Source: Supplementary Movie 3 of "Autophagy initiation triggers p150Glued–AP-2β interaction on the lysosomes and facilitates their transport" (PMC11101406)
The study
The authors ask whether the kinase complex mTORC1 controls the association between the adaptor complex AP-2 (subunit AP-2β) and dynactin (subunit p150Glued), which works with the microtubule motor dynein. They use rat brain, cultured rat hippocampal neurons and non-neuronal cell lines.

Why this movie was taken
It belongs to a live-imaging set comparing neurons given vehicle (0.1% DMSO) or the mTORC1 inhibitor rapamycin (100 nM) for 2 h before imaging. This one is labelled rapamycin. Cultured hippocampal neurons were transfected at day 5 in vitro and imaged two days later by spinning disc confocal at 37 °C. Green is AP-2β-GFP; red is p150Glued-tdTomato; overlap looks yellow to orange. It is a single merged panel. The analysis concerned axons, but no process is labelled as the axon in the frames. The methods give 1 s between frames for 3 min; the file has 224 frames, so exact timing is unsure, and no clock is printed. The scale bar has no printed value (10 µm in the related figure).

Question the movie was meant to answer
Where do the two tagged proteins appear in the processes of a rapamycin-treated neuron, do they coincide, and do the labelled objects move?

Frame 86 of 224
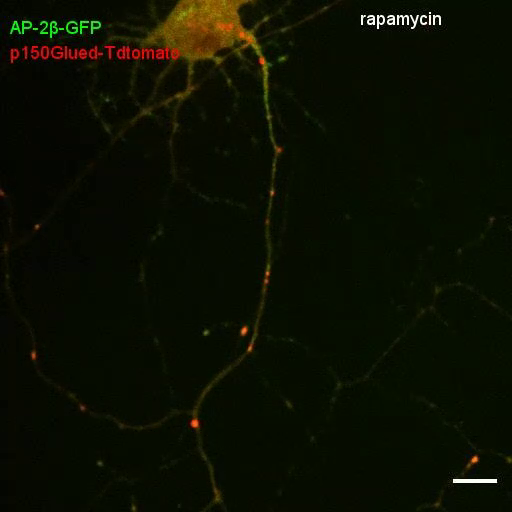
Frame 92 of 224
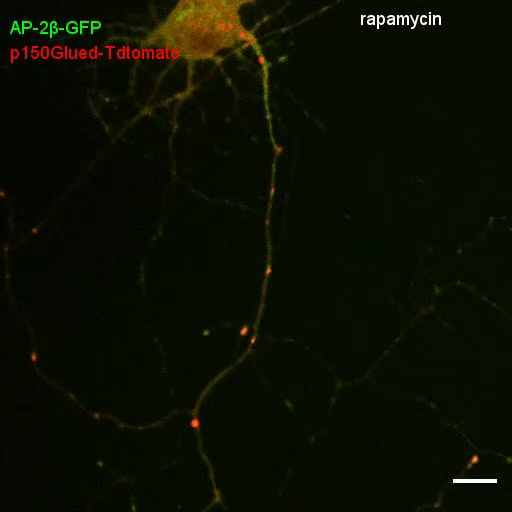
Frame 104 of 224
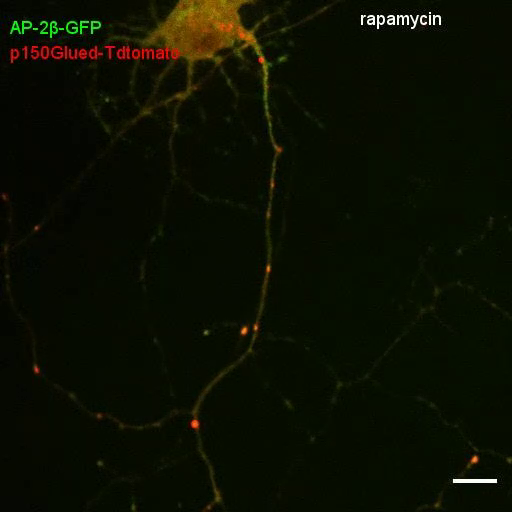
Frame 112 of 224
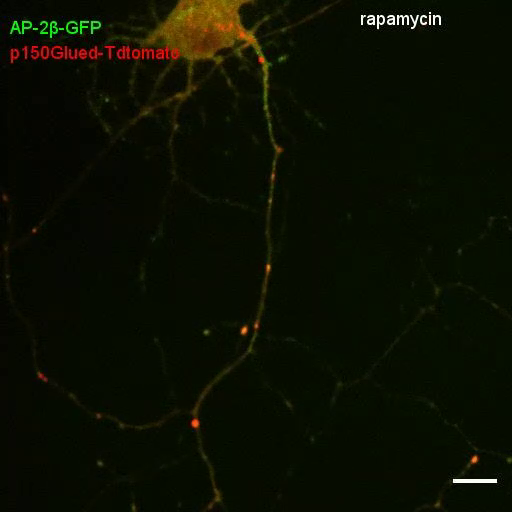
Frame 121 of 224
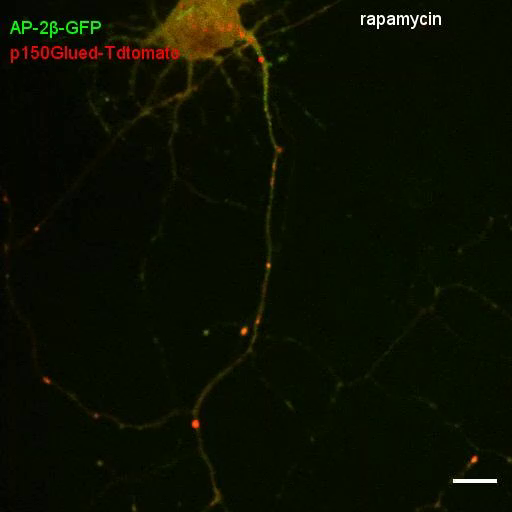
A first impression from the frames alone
One long-lived AP-2β site repeatedly stops p150Glued carriers and gains AP-2β from these encounters. Seen: a weak AP-2β spot sits at the same place before any carrier reaches it. The lower pair arrives around frames 89-92 and AP-2β there rises severalfold. The carrier nearest the branch arrives at about frame 220, and again both labels brighten together. Known: most clathrin-coated pits last seconds to a couple of minutes, so a site that persists for the whole movie is more like a plaque, a presynaptic-type hotspot or a parked organelle. Inference: the site may be a dock where retrograde carriers leave or exchange adaptor, not a passive obstacle. Simple co-residence of a stalled carrier with the site could explain part of the rise.

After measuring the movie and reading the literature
Axonal carriers overlap a parked AP-2 spot
A small spot of the adaptor AP-2 stays put in a nerve cell's axon for the whole movie and two groups of moving carriers run into it, but the brightening is, within error, just the overlapping objects added together.

The test that would settle the claim, following AP-2 label from carrier to spot, cannot be done with a merged movie. The test that can be done, whether the merged object holds more AP-2 than its parts, shows no significant gain in 2 of 2 encounters at this spot. It came out less clearly in the one independent axon.

The spot is real. A thin green-rich line stays near y=266 from first frame to last and carries some p150 before any visit. A supplementary figure of the same neuron shows that the shaft is the axon, with the spot in the faint distal part of the neurofascin stain. Two carriers bunch together and reach the spot at frames 87-98. Near frame 124 one red-rich object leaves and another stays. A third carrier arrives at about 218, and the movie ends.

Total green over the segment is 2620 apart and 2636 merged for the pair, and 2713 then 2929 for the third carrier. The separately encoded Movie 4 of the same axon gives -2% and +10%. The local 2.5-fold rise is therefore what overlap gives, within 10-25% scatter. The spot stays brighter afterwards because one object remained, and the remainder is below spot plus one carrier.

Three measurements pull the other way. Red falls when the pair merges, so green/red rises. A second fixed spot at y=197 shows +32% green on merging, within one standard deviation. In the DMSO axon of Movie 2 the fixed spot's green rises by half and lasts; over a wide window total green is up 25% with red flat, although a narrower window and earlier baseline remove the gain. These lower my confidence to about 75% and leave a small exchange open.

The place is not clearly special as a stop. Three of three long stops that could be checked were at positions with no earlier AP-2 excess, and three of three passages over other fixed AP-2 spots lacked a long stop. One carrier parked and became a lasting two-colour spot.

The spot's identity and the cause of stopping are untested. The source paper plots what appears to be this kymograph in Fig. 1C and says only that the objects were largely immobile. Stationary axonal AP-2 puncta, mostly synaptic, were already reported, as were amphisome stops at boutons. What is left is two meetings at one spot in one axon, with no consequence shown.

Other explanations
1. Dock that gains or exchanges AP-2 (about 12%). For: Movie 2 spot rise and wide-window +25%; green/red ratio rises at merging; the leaver has green 614 against 864-1064 for the incoming objects. Against: no surplus in 2 of 2 encounters here; the leaver's red is also lower (1941 against 2280-2863), so it may be the dimmer carrier; a second object stayed.
2. Site-specific stopping (about 15%). For: 2 of 2 arrivals met the spot, the pair stayed about 35 frames. Against: 3 of 3 long stops at places without prior AP-2; 3 of 3 passages over other AP-2 spots; c3's stop is cut off by the end.
3. Real fusion then fission (about 20%, compatible with superposition): below resolution.
4. Loss of red at merging from display clipping or compression versus real p150 release: not separable. Shaft red peaks reach 254, though only 4 shaft pixels are ≥250.
5. Red-to-green leakage: pure red label shows green 29 against background 15; cannot create the spot seen before visits.
6. Bleaching/focus: the branch blob's green fell 5557→3558 over the movie, so a small gain could be partly masked.

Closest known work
PMC5385568 (opened at keyword passages), the nearest: >80% of stationary axonal AP-2 puncta lie at synapses, and AP-2 moves retrogradely with LC3. Same: fixed AP-2 spots plus retrograde AP-2 carriers. Left over: carriers meeting a fixed spot, seen here twice, with no shown consequence.
PMC6884526 (opened at keyword passages): retrograde TrkB/LC3 amphisomes stop preferentially at active boutons. Differs: other labels, synaptic marker present.
PMC11101406 (source; opened).
PMC9634976 (axonal autophagosome-lysosome fusion; title; could not be opened).
PMC2731173 (pits versus long-lived plaques; listing only, a check, not opened).

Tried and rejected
Drift, repeated frames, green saturation: excluded. Multi-Gaussian fits lose signal on merging (red 5746→3881), so the fit-free integral was used. The Movie 2 fits were unstable (incoming object green 78±107); repeated as integrals, which still show a window-dependent rise. The tracker failed on carrier A. My earlier passage past y=207 is dropped: that spot did not exist yet (10±3). Correction: in Movies 6 and 8 AP-2 is red, so the grey panels in a check show TrkB there. Searches for AP-2 hotspots, clathrin packets, collisions, and stalled pits or halted cargo in the initial segment found nothing closer.

